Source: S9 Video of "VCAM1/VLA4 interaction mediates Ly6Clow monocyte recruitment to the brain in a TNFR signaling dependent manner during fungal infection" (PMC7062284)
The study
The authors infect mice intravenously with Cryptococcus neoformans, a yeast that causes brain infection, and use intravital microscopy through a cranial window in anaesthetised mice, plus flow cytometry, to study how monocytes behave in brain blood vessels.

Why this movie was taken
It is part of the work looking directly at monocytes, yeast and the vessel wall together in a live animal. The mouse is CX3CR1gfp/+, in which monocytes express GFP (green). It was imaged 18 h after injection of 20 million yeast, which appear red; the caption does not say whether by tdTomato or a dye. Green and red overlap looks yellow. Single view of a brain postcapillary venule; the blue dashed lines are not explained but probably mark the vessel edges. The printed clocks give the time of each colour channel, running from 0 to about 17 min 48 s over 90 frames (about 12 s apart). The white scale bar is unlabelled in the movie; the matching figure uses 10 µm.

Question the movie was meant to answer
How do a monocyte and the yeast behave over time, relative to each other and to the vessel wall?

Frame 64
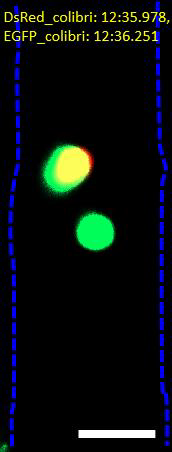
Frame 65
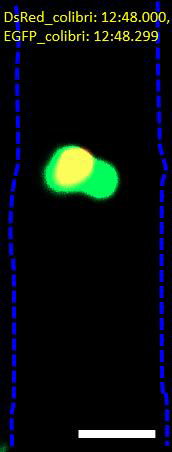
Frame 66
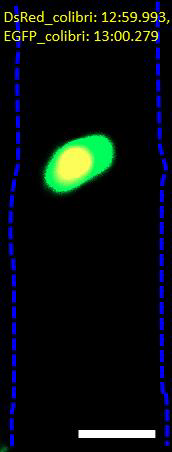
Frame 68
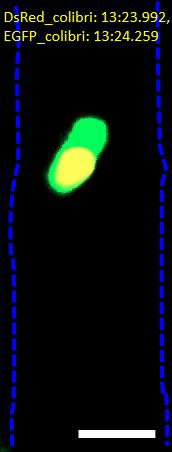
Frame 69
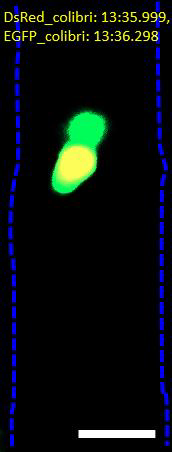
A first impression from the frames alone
The second monocyte orbits the anchored one at about one cell diameter, then lets go. Seen: steps fall from about 14 to 7, 3.5, 1.5 and 1 µm per 12 s while the newcomer goes from the rear lumen-facing flank to the downstream pole. My rough estimate from the sheets is that the centres stay about 4–5 µm apart through this turn, if the bar is 10 µm. It then jumps 6.4 µm in 12 s. Inference: near-constant separation, slowing and release favour real mechanical contact or a tether over chance overlap at another depth. This would be reversible capture of one monocyte by another. Known: leukocyte-on-leukocyte capture through L-selectin and PSGL-1 occurs elsewhere, but no adhesion molecule is labelled here.

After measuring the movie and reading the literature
A passing monocyte brakes but does not orbit
In one encounter, a second immune cell slowed for about a minute while its image overlapped a yeast-carrying cell stuck in a mouse brain venule, but it did not circle at a fixed distance and it made one equally slow step when clear of that cell, so capture of one cell by the other is not shown.

What cannot be tested comes first. There is one encounter, no depth stack, no newcomer crossing this spot without an anchored cell, and no labelled adhesion molecule. Capture is therefore neither shown nor strictly excluded.

A round GFP monocyte without visible yeast enters the venule, overlaps the yeast-bearing monocyte for five frames and moves on. The slowing is real: steps per 12 s fall from 14.7 um to 6.9, 3.4, 1.3, 1.1 and 0.8 um, then jump to 6.7 um. The orbit is not. Through the overlap the newcomer's centre follows a line within fit error, whereas a circle about the anchored cell misses by 5.1 px; synthetic merged frames show that the method would have recognised an orbit. The bearing turns because any pass makes it turn, and separation grows from 3.8 to 5.0 um before the jump. The straightness holds only for the overlap: with the frames before and after, the line misfit is 4.9 px, so the path bends gently.

Capture is weakened by a 1.2 um step one frame after "release", at 11-12 um from the anchored cell. The newcomer can slow with no partner. Yet slow steps concentrate in the overlap, 3 of 4 against 1 of 8 outside, which favours some effect of the anchored cell.

Focus gives a crude depth clue. When the anchored cell is sharpest (63, 69, 72) the newcomer is blurred or dim, and when the newcomer is sharp (64, 70, 71) the anchored edge is softer (rank correlation -0.81, n=9). This suggests different depths. Against it, both edges are similar in frames 65-68, the overlap alone gives p=0.13, and a few micrometres of offset would still allow touching.

In 1 of 5 other movies, S10, a monocyte skirts a yeast-bearing one, partly behind a third cell, at crawling speed and without a jump. None of the five could test slowing and release.

The paper uses S9 to show yeast carriage, and its printed stills omit the encounter. It reports rolling and adhesion depending on VLA4/VCAM1, with little effect of selectin blockade on recruitment. The nearest opened result is neutrophils tethering to rolling neutrophils through L-selectin. Jumps when a tether to the surface breaks need no second cell.

My verdict is inference: ordinary stop-and-go wall motion past a stationary cell, 55%; incidental contact or obstruction, 33%; specific reversible capture, 8%; mislinked cells, 4%. Fast z-stacks of many newcomers, with and without an anchored cell at the site, would separate these.

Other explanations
1. Brief mechanical contact or obstruction without a specific bond: sliding over or around the anchored cell, or slowed by its flow disturbance (33%). For: slow steps concentrate in the overlap (3 of 4); gentle bend of the path; similar focus in 65-68; an offset of up to about 4 um in depth still permits touching; S10 shows 1 monocyte skirting a yeast-bearing one. Against: slow step when clear; separation rises before the jump; the anchored cell's fitted centre does shift (x 67 to 73 px, then 70), but it shifts as much in 63 and 72 with no partner overlapping, so no pull is shown.
2. Selectin-type secondary capture and release (8%). For: slow phase, then a 6.7 um jump. Against: no orbit, rising separation, 1 slow step without partner, no molecule labelled; blocking E-, P- and L-selectins had negligible effect on monocyte recruitment, which does not test single encounters.
3. Different cells in successive frames (4%). For: 12 s interval; other GFP cells appear in frames 36-45. Against: one similar-sized cell per frame, continuous path.
4. Drift or splicing. Rejected: the anchored cell moves about 1 um while the newcomer moves over 50 um.

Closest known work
Nearest opened: PMC5437312 (passages): neutrophils tether to and roll on other rolling neutrophils through L-selectin/PSGL-1 in vitro, blocked by anti-L-selectin; it says secondary tethers may matter in larger venules in vivo. Same class of event as claimed; differs in cell type and in having a molecular test. Left as new: at most one unproven instance involving a yeast-bearing monocyte in a brain venule. It cites Kunkel 1998 and Eriksson 2001 on secondary capture in vivo; Eriksson could not be opened, Kunkel was not tried.
PMC7062284 (opened, source): same movie; rolling, adhesion and selectin blockade; encounter not mentioned in passages read.
PMC4928115 (passages): each tether break makes a neutrophil rolling on P-selectin jump forward, with no second cell; a microjump, much faster than these 12 s steps.
PMC5742122 (passages): review of patrolling monocytes crawling on endothelium; no matching encounter seen.
PMC6734394 (passages): neutrophils and Cryptococcus in brain vessels; no second-cell capture seen.

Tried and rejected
Simple thresholding merges the cells in 65-69; replaced by two-body fits with four templates, newcomer centres agreeing to about 1 px and separations to about 2 px. Orbit rejected with a synthetic positive control. A straight track over the whole of 64-70 is also rejected (4.9 px misfit). Automatic tracking in S10 failed in frames 15-20. S3, S5 and S7 were viewed for stop-and-go cells, but sampling did not allow reliable linking, so wall stop-and-go is not independently measured. Edge widths come from a saturated display movie and rank focus only. All tool calls are used, so no missing test could be added.

